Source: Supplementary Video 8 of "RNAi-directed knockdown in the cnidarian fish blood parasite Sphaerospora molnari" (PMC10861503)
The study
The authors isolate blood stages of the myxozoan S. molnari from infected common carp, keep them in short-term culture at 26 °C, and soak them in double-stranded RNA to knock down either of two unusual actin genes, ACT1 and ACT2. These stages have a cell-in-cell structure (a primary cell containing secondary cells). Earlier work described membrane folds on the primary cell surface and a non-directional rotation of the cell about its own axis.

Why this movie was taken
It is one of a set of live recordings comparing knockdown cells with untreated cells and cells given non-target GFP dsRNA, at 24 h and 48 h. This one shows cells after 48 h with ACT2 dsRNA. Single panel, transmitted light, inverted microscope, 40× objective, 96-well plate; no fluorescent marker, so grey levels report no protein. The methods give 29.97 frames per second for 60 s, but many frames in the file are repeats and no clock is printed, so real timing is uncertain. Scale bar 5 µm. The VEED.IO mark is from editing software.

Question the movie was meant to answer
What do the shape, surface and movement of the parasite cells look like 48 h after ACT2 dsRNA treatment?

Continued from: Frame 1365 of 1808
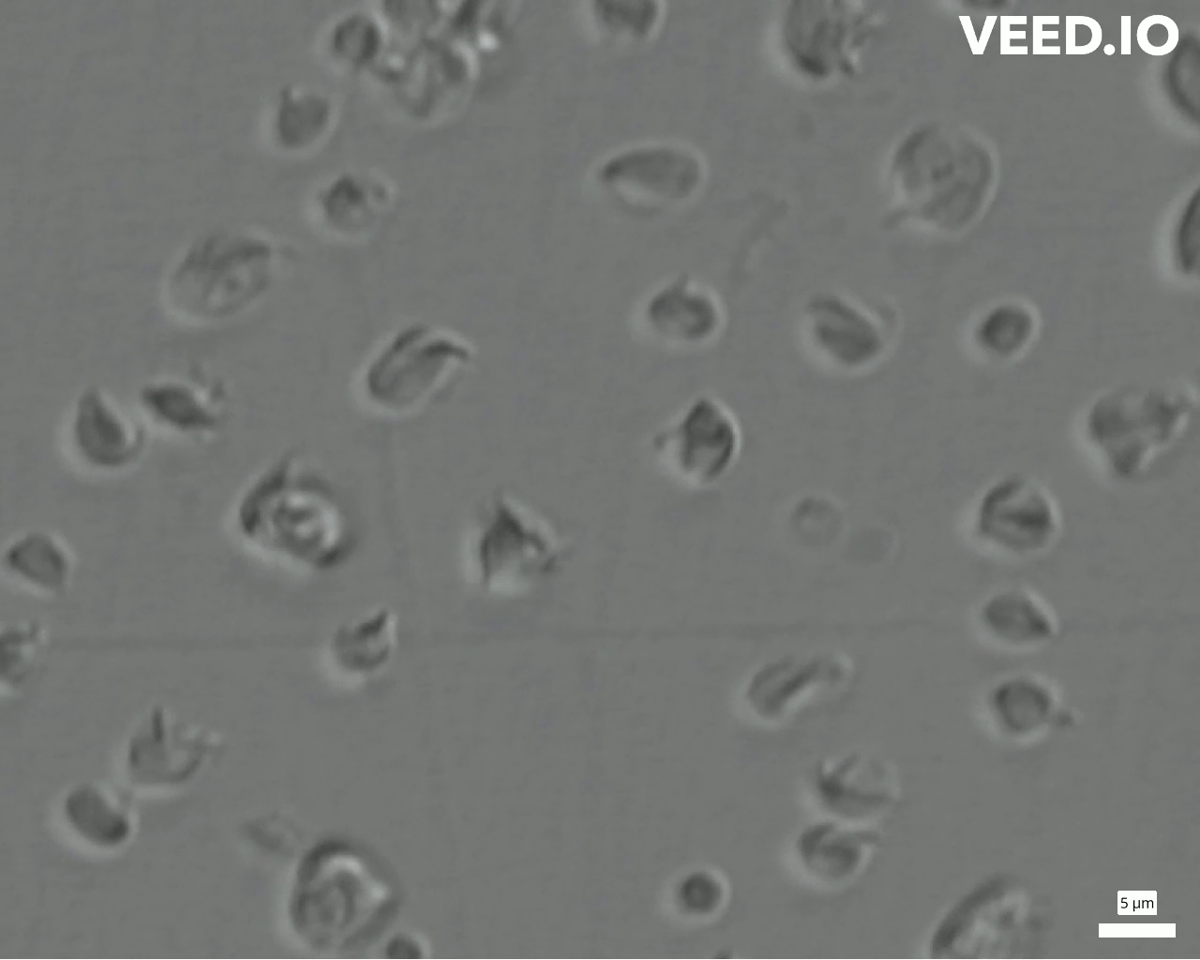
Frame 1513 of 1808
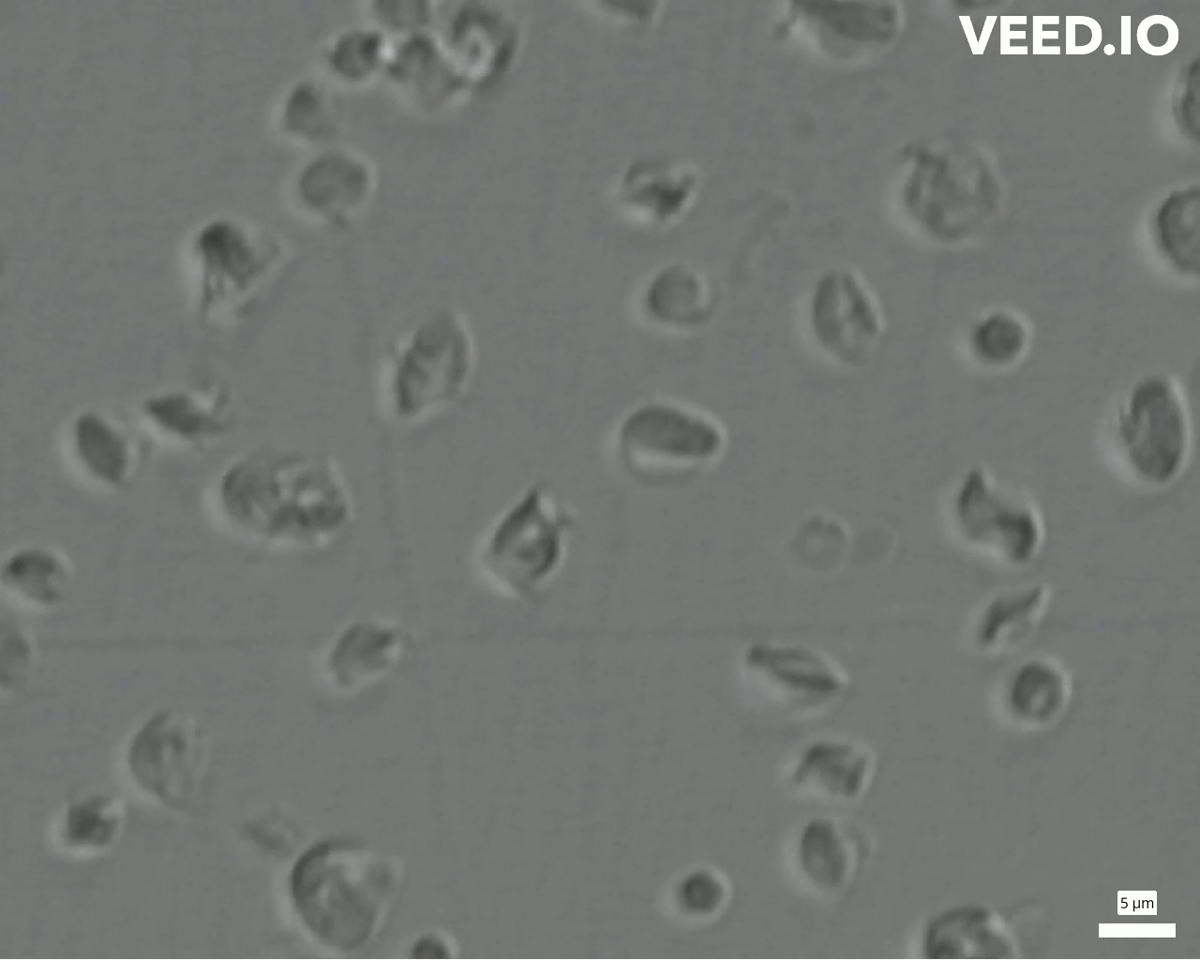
The parasites keep tumbling and reshaping in place, and the large folded cell makes its inner ring look less like a secondary cell. The ring persists for a while, with bright spots and then a spiral inside it, before the body opens into a fan of ridges, becomes blunt-ended, then bears fine projections along one side, and ends as a mottled oval without a clear ring. A cup-shaped or rolled fold fits better, although a secondary cell could have turned out of focus. In the large cell beside the inert round cell, distinct round bodies come into view more than once and suit secondary cells better.

The upper teardrop-shaped cell gives clean evidence of rotation: it shortens to a compact, dense profile, lengthens again, swings nearly perpendicular, then recompacts, as an elongated body would when seen end-on. Its neighbour toward the centre instead goes from compact to a thin crescent, curls into a hook and opens into a smooth ellipse, so bending or folding probably contributes too.

The nudged inert cell ends about 1.7 µm farther out, after renewed brief contact. Pushing is possible, but diffusion away from a neighbour that blocks the way back could also do this. Activity still shows no decline after ACT2 dsRNA.

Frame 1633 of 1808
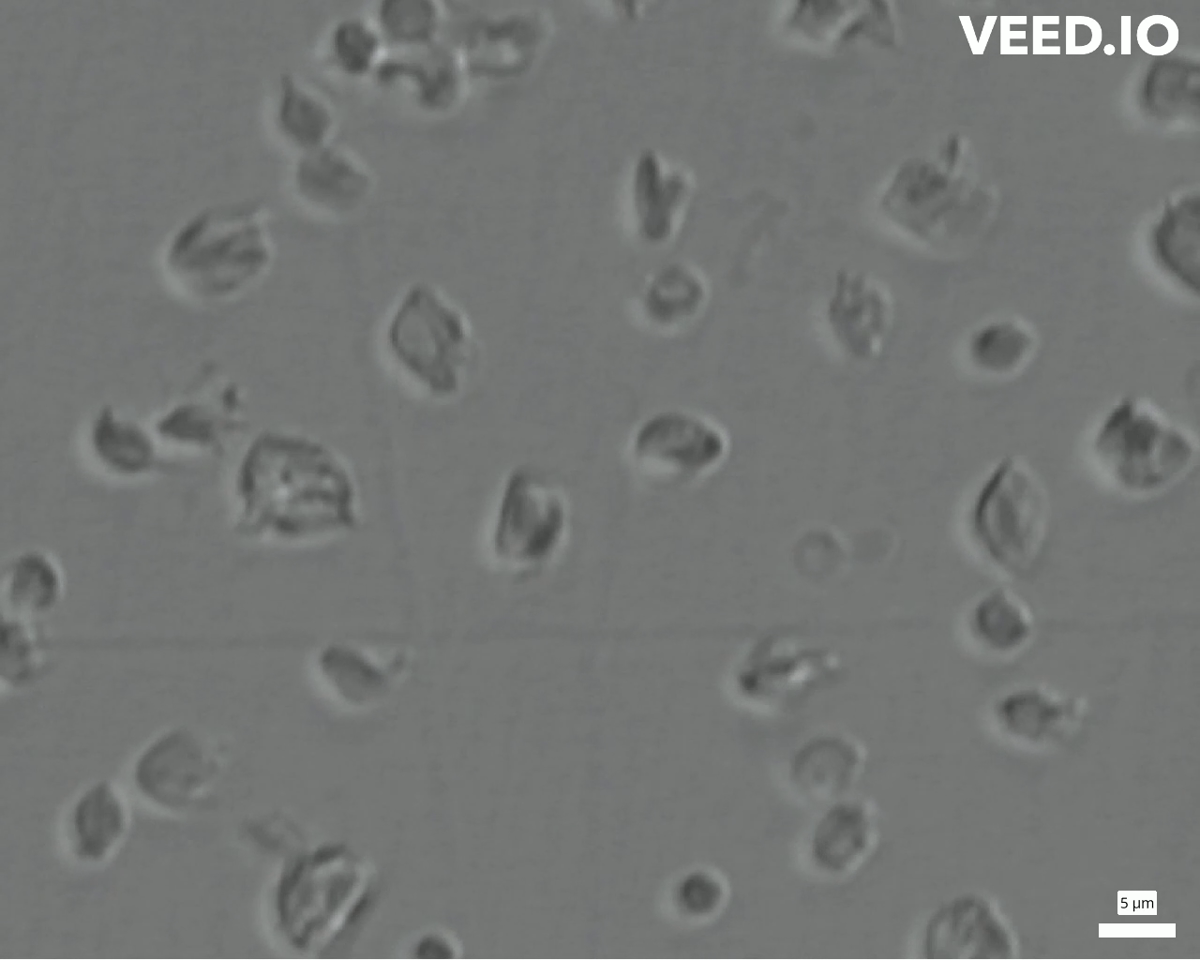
The parasites keep turning and refolding in place, and the large folded cell gives its clearest view yet of a curled surface. Its mottled body shows nested inner crescents, which become a spiral with a bright centre. The spiral then gives way to lengthwise ridges, and the cell ends angular, with pointed corners and a ragged edge. A rolled membrane fold unwinding or turning over fits this better than an enclosed secondary cell, which should keep a closed outline, though focus could still mislead.

The central cell thins to a curved blade with a serrated edge, collapses into a spiky clump, then becomes a compact oval; rotation alone would hardly produce that sequence. Next to it in the field's left part, a smooth neighbour of the spindle cell grows a short tail, curls into a hook and rounds up again. The spindle cell itself is not quite fixed: it slowly tilts and its body shortens from about 5 to 3.5 µm, with its end processes spread, probably because it tips about its attachment and is seen foreshortened.

The nudged inert cell, now clear of the large cell, still wobbles by up to about 1 µm without a lasting shift, so it can move without being touched. Folding probably still runs on remaining actin.

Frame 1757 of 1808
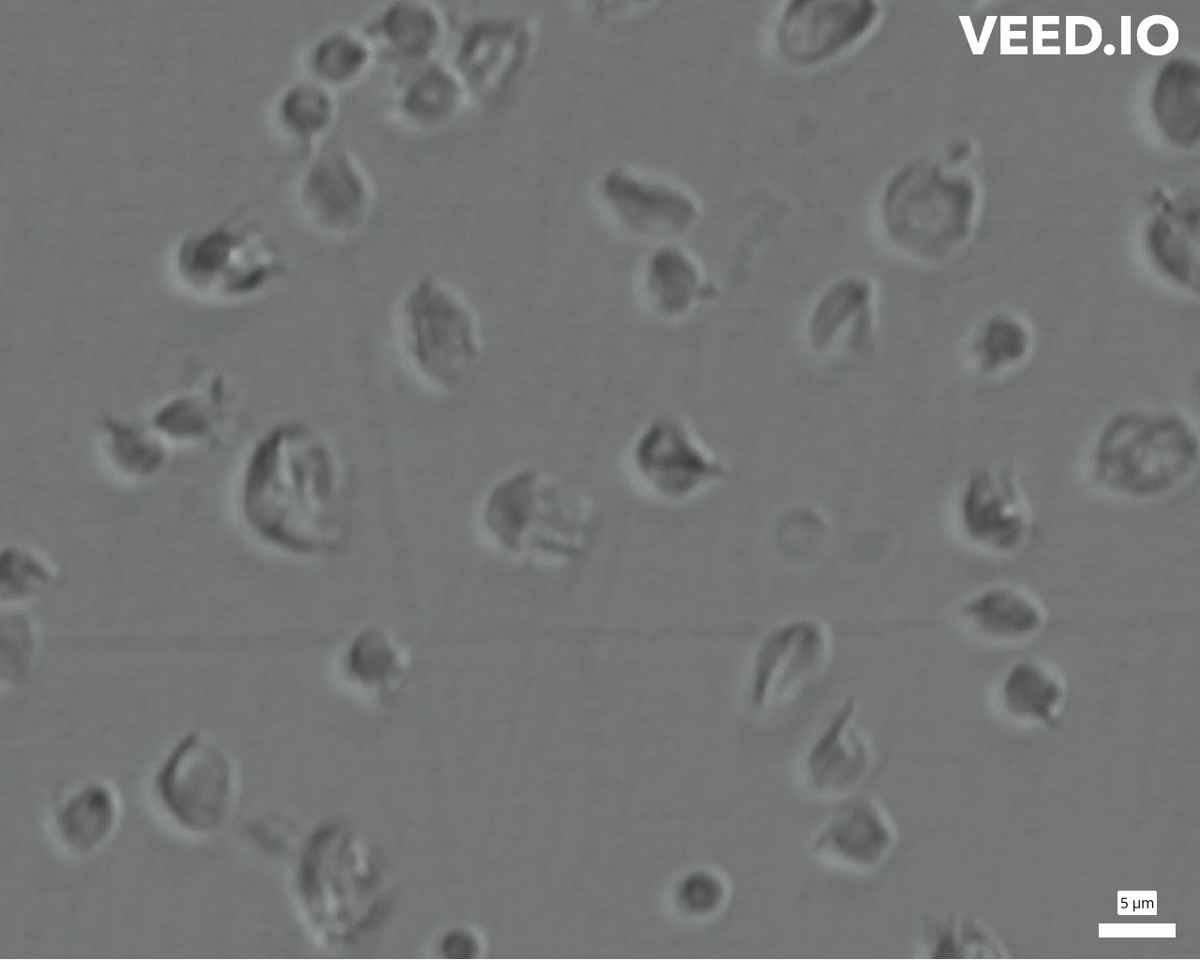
The parasites are still turning and refolding as the recording nears its end, and the large folded cell reopens the question of its inner ring. It draws out a side process, lengthens into a ridged ellipse, then compacts around a bright, closed ring before its lengthwise ridges return. Such a brief ring still fits a cupped fold better, but its closed outline means a secondary cell cannot be excluded. The large cell near the inert round one makes a stronger case: a smooth, round body about 3 µm across stands out inside it for a short time, probably a secondary cell.

The cell beside the folded one, toward the centre, goes from ragged to smooth and domed, frays, becomes bean-shaped, and ends with a pale fringe fanning from a rounded body. Folds probably retract and spread again, as rotation alone explains this poorly. Farther right, one cell tapers toward two neighbours to form a brief chain, then rounds away, so contact does not become lasting adhesion.

Early on, the nudged inert cell drifts outward by a further 1.5–2 µm with a clear gap between it and the large cell. Diffusion, perhaps with stirring of the medium, therefore explains this shift better than direct pushing. ACT2 dsRNA has not abolished motility here, though subtler defects need the controls.

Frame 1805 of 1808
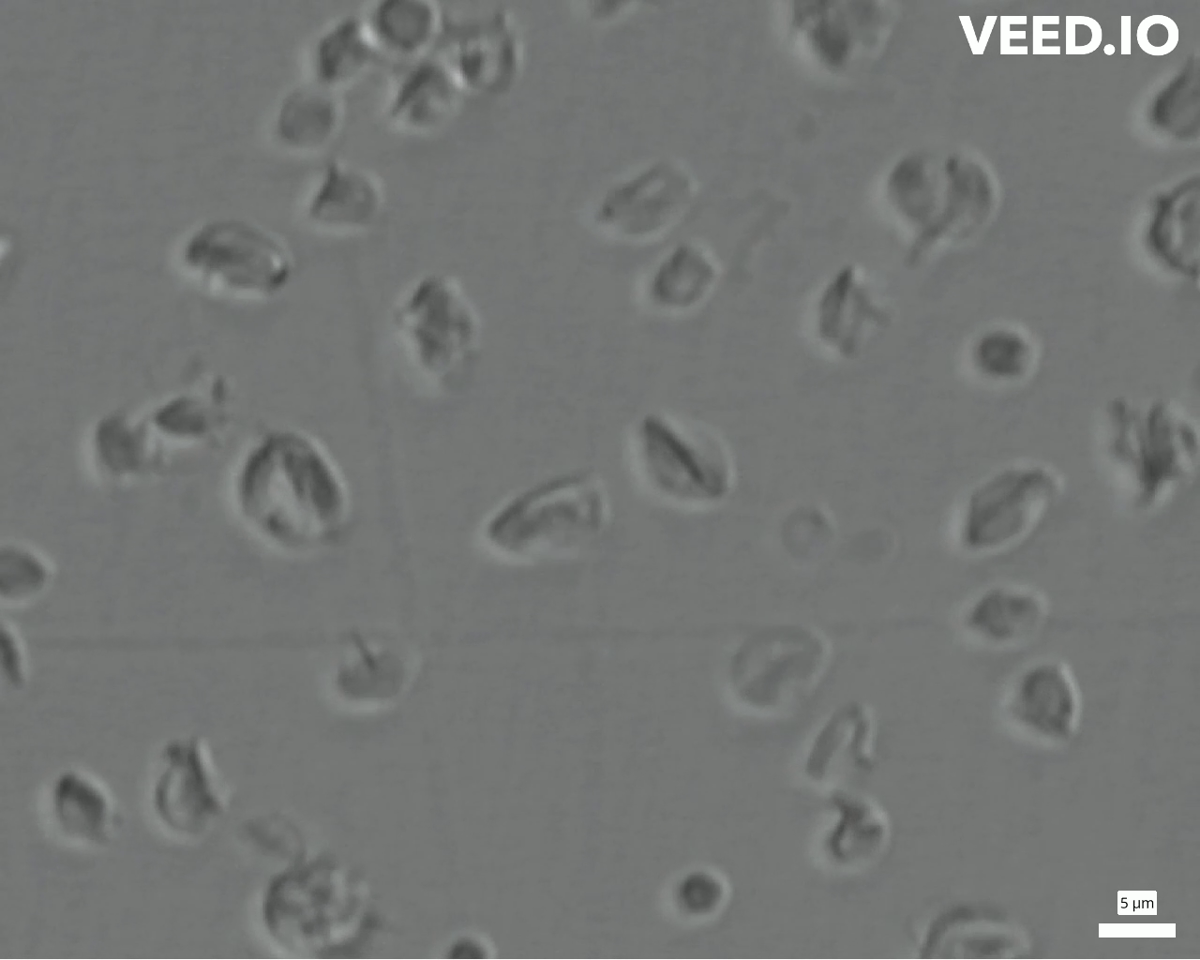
The parasites are still turning and folding as the recording ends, with no visible decline 48 h after ACT2 dsRNA. The large rounded cell at the upper right loses its small knob, draws out a tail on the opposite side, then becomes two-lobed with the tail near its cleft. A fold curling inward probably explains this, since a knob and tail could be one flap turning around the body, though the recording ends too soon to exclude early separation of two cells.

A small cell left of centre thins to a forked sliver, then broadens to a pale disc still bearing a spike, as a flattened body turning over would. The once-fringed cell swings from a broad oval to a narrow rod and ends as a curved wedge, combining rotation and probably bending. The spindle cell stays inert.

Residual ACT2 or ACT1 may sustain this activity, but without knockdown measurements or controls, the movie cannot show that ACT2 is dispensable.

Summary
Blood stages of *S. molnari* turn and refold almost in place, and most cells in this field were still doing so 48 h after ACT2 dsRNA. Already varied at frame 1, they exchanged ridged, cupped, spiky and smooth forms. The large central cell passed from notched through ridged to oval between frames 157 and 249, without dividing. The once-slow oval cell regained its folds by frame 349, and star-shaped cells arose from nearly smooth ones by frame 1017. Between frames 1029 and 1041 one cell turned through roughly a quarter turn with its ridge intact, the clearest rotation. Around frame 1365, one upper cell narrowed and widened like a flattened body turning over, while the large folded cell bore a long process, then fine projections. Activity showed no decline by frame 1805. A spindle-shaped cell and two smooth, round cells showed no folding; at least one round cell is probably stuck to the plate, so the absence of any shared displacement, not their stillness, argues against flow as the driver. Rotation and membrane folding act together, as in the known fold-induced tumbling, which an actin inhibitor disrupts (PMC5159882); here ACT1 or residual ACT2 may power it, though nothing labels actin. Nominally the record lasts 60 s, but repeated frames leave true rates uncertain.

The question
The movie answers this partly. It answers clearly for visible behaviour: 48 h after ACT2 dsRNA, most cells are irregular and changeable, with ridges, sheet-like folds and finger-like or pointed projections, and they turn and reshape with little net travel (frames 1, 349, 1017, 1365 and 1805). Smooth, rounded forms are often temporary; a few cells remain round and inert. Shape change that rotation alone explains poorly is best seen around frames 157–249 and 1513–1633. Compared with the companion 48 h recordings, these cells change their appearance about as fast as cells given GFP dsRNA: after 16 file frames the typical cell image correlates with itself at 0.68 here and 0.67 there. Images still similar after 32 frames (correlation above 0.7) make up 31% here, 33% with GFP and 47% with ACT1 dsRNA. Untreated cells change faster by this measure, but that field also shifts more and the clocks are unverified. The authors' captions likewise describe normal fold-induced tumbling for ACT2 and loss of axial motility with continued folding for ACT1 at 48 h. One field per condition and no knockdown measurement here mean subtle defects in fold size or speed are not excluded, nor is ACT2 shown to be dispensable.

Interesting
First, active cells alternate between smooth and folded states, as around frames 917–1017. This could reflect cycles of actin assembly and retraction, or merely changing views. I am fairly confident of the alternation, less of its cause; fast three-dimensional imaging with a membrane dye, with and without an actin inhibitor, would separate these.

Second, the spindle cell never folds beside tumbling neighbours; it keeps its form until about frame 1470, then slowly tilts and foreshortens. It could be dying, stuck to the plate or a different stage. I am confident it does not fold, not why; viability dye, stage markers and gentle flow would help, with single-cell ACT2 transcript staining to test uneven knockdown.

Third, an inert round body beside the large lower cell moves outward by 1.5–2 µm at a time (around frames 1277–1365, 1365–1513 and 1633–1757). Contact accompanies some of this, but the last shift happens across a clear gap, and its jitter, about 0.1 µm²/s at the nominal clock, is what diffusion alone would give a 3 µm body. Active pushing or stirring is therefore possible but unproven; tracking loose beads near and far from active cells, and near killed ones, would test it. The same large cell briefly shows round inner bodies of about 2.5–3 µm (frames 1293–1305 and 1649–1657), probably its secondary cells; a nuclear stain would confirm this.

